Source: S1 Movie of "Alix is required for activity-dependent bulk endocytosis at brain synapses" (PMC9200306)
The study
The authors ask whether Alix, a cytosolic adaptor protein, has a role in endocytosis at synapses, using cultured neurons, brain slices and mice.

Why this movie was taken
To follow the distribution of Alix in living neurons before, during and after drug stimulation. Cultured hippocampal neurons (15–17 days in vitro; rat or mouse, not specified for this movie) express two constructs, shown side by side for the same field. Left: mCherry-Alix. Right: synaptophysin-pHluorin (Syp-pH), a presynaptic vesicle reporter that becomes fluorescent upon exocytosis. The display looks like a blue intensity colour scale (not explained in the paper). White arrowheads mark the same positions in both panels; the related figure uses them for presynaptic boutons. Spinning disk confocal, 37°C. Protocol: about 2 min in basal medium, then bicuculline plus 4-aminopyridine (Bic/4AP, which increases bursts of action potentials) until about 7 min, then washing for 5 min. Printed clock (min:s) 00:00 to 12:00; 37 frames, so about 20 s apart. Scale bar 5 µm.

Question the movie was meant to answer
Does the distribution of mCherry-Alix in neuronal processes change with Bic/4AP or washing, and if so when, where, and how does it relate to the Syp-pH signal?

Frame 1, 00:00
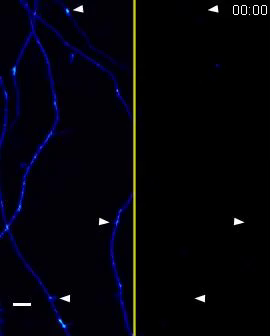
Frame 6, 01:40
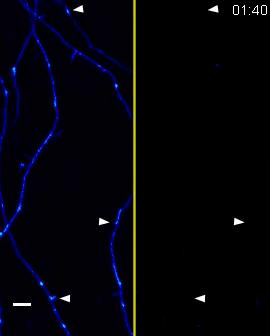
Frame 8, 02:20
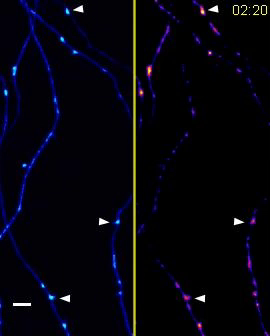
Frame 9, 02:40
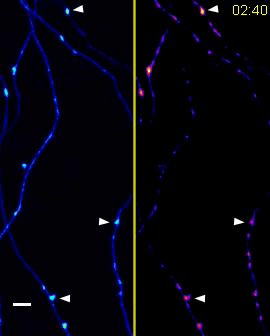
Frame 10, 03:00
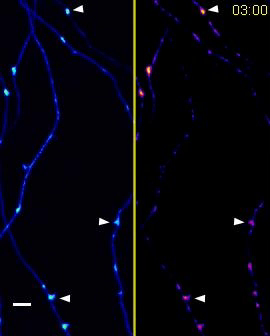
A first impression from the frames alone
The longer runs of Alix clusters share one direction, before, during and after stimulation. Seen: the clearest long displacements run up the field toward the upper-left crossing, or toward the crossing of the central and lower axons. They include the upper-axon spot before the drug (frames 4-7), the upper-axon pair (frames 11-24), a central-axon spot rising from the lower bend (frames 19-22), a cluster leaving the lowest marked bouton (frames 22-24) and the late central-axon spot (frames 34-37). Backward moves seem shorter. Established: axonal microtubules are uniformly polarised, and late endosomes and other degradative organelles show net retrograde transport; Alix is linked to endosomal ESCRT machinery. Inference: some mobile Alix may mark endosomes leaving for the soma, a population separate from the activity-recruited bouton pool. Axon polarity is unknown here, and 20 s sampling limits identity.

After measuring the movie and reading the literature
Moving Alix clusters mostly travel one way
In one recording, all ten Alix clusters traced by eye over at least 3 µm moved the same way across the picture, five of them along one nerve-cell process and mostly during drug stimulation, but it is unknown whether that way leads to the cell body.

This paper shows Alix gathering at active synapses. The first reader noticed clusters that travel, mostly one way. Two limits come first: there is one Alix movie, and no soma or microtubule marker, so "toward the cell body" cannot be tested.

The travelling is real. Tracing four processes, I read 13 runs by eye. Eleven go up-field, including 10 of 10 of at least 3 µm and 7 of 7 of at least 5 µm. The clearest are in the upper process, where a cluster moves about 9 µm in frames 8-14 and a pair pauses, then crosses the field in frames 18-27. Fixed structures drift less than half a pixel.

The general claim is weaker than its title. Only the upper process has a firm bias (75% up-field, z=6.4; stable across shift ranges). The central process is suggestive and loses significance at larger shifts. The lower process has no overall bias, and at short shifts moves significantly the other way, because a spot creeps 1-2 µm toward the marked bouton. Pooling all but the upper process gives nothing (p=0.71). "Before, during and after" is uneven: of seven runs of at least 5 µm, none precedes the drug, six begin during it and one is in wash; one further faint event in a thin process precedes the drug. The endophilin movie has no visible runs, but one of its processes fooled the same statistic through slow band drift, so modest p values deserve little trust.

A second finding bears on the interpretation. During the drug, Alix and the vesicle reporter brighten at the same places and times in all four processes, even away from fixed boutons (r=0.31-0.44). Two multi-frame Alix runs carry the reporter in every frame; other upper runs do so in about half or fewer, and the reporter alone shows no significant direction. So some moving Alix seems to travel with released synaptic membrane, which weakens the idea of a separate population.

I favour endosomal transport, probably retrograde, because the runs are long and one-directional whereas shared vesicle packets are reported moving both ways. That is inference.

The paper does not report this: it calls resting Alix homogeneous, measures fixed synaptic regions, and its figure leaves out the upper process. The nearest result is CHMP2b, whose retrograde transport rises with the same drugs; Hrs shifts the opposite way. What is left as new is Alix itself as a moving passenger, in one field. Imaging at 1 s with a known soma, Rab7 and dynein inhibition would decide it.

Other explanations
1) Vesicle packets shared between boutons with Alix attached, about 20%. For: some movers are Syp-pH positive and pause. Against: such packets move both ways, and recycling vesicles are described as moving in about 1 µm actin-based bouts (abstract). 2) Local flicker or sequential recruitment at fixed sites, about 10% for upper, higher for the two jump-only cases. Against in upper: the pair crosses positions with no static spot. 3) Anterograde carriers, about 10%: up-field may lead away from the soma. 4) Dendritic transport, about 5%: spine-like protrusions are visible; Syp-pH puncta favour axons but do not prove it. 5) Drift, focus or compression: excluded for the long runs, but able to produce modest statistics.

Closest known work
Nearest, opened (passages): PMC11871287, ESCRT-III protein CHMP2b in 14 DIV hippocampal axons; 2 h Bic/4AP raises motile vesicles from about 28 to 54% and only retrograde movement (10 to 20%); those shared with Hrs show a retrograde bias. Same: ESCRT-linked protein, cells, drugs. Differs: not Alix, hours not minutes, no Syp-pH. PMC9152131 (opened, passages): Hrs moves in mixed directions; activity raises anterograde and bidirectional motion, the opposite bias. PMC5427517 (opened, passages): bicuculline raises retrograde flux of toxin-labelled endosomes; bulk endosomes proposed as source. PMC2908741 (opened, passages): bidirectional vesicle packets. PMC6385319 (abstract): Rab5 endosomes, strong retrograde bias. PMC4886688 (abstract): Alix in clathrin-independent endocytosis. Left as new: Alix itself moving in neuronal processes in long same-direction runs, some with bright Syp-pH, within minutes; my searches found no report of it, which does not prove there is none.

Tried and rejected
Whole-frame registration was locked by the drawn arrowheads; drift remeasured on an arrow-free region. Automatic linking joined different spots across gaps. The first motion statistic failed to detect injected opposite runs. The static-subtracted one reversed or detected them in central and lower and in two of three endophilin processes, but barely moved in upper and right, and it gave a false positive from band drift. My earlier statement that the endophilin movie is statistically clean holds only for the first, less sensitive statistic and is withdrawn; visually it has no runs.

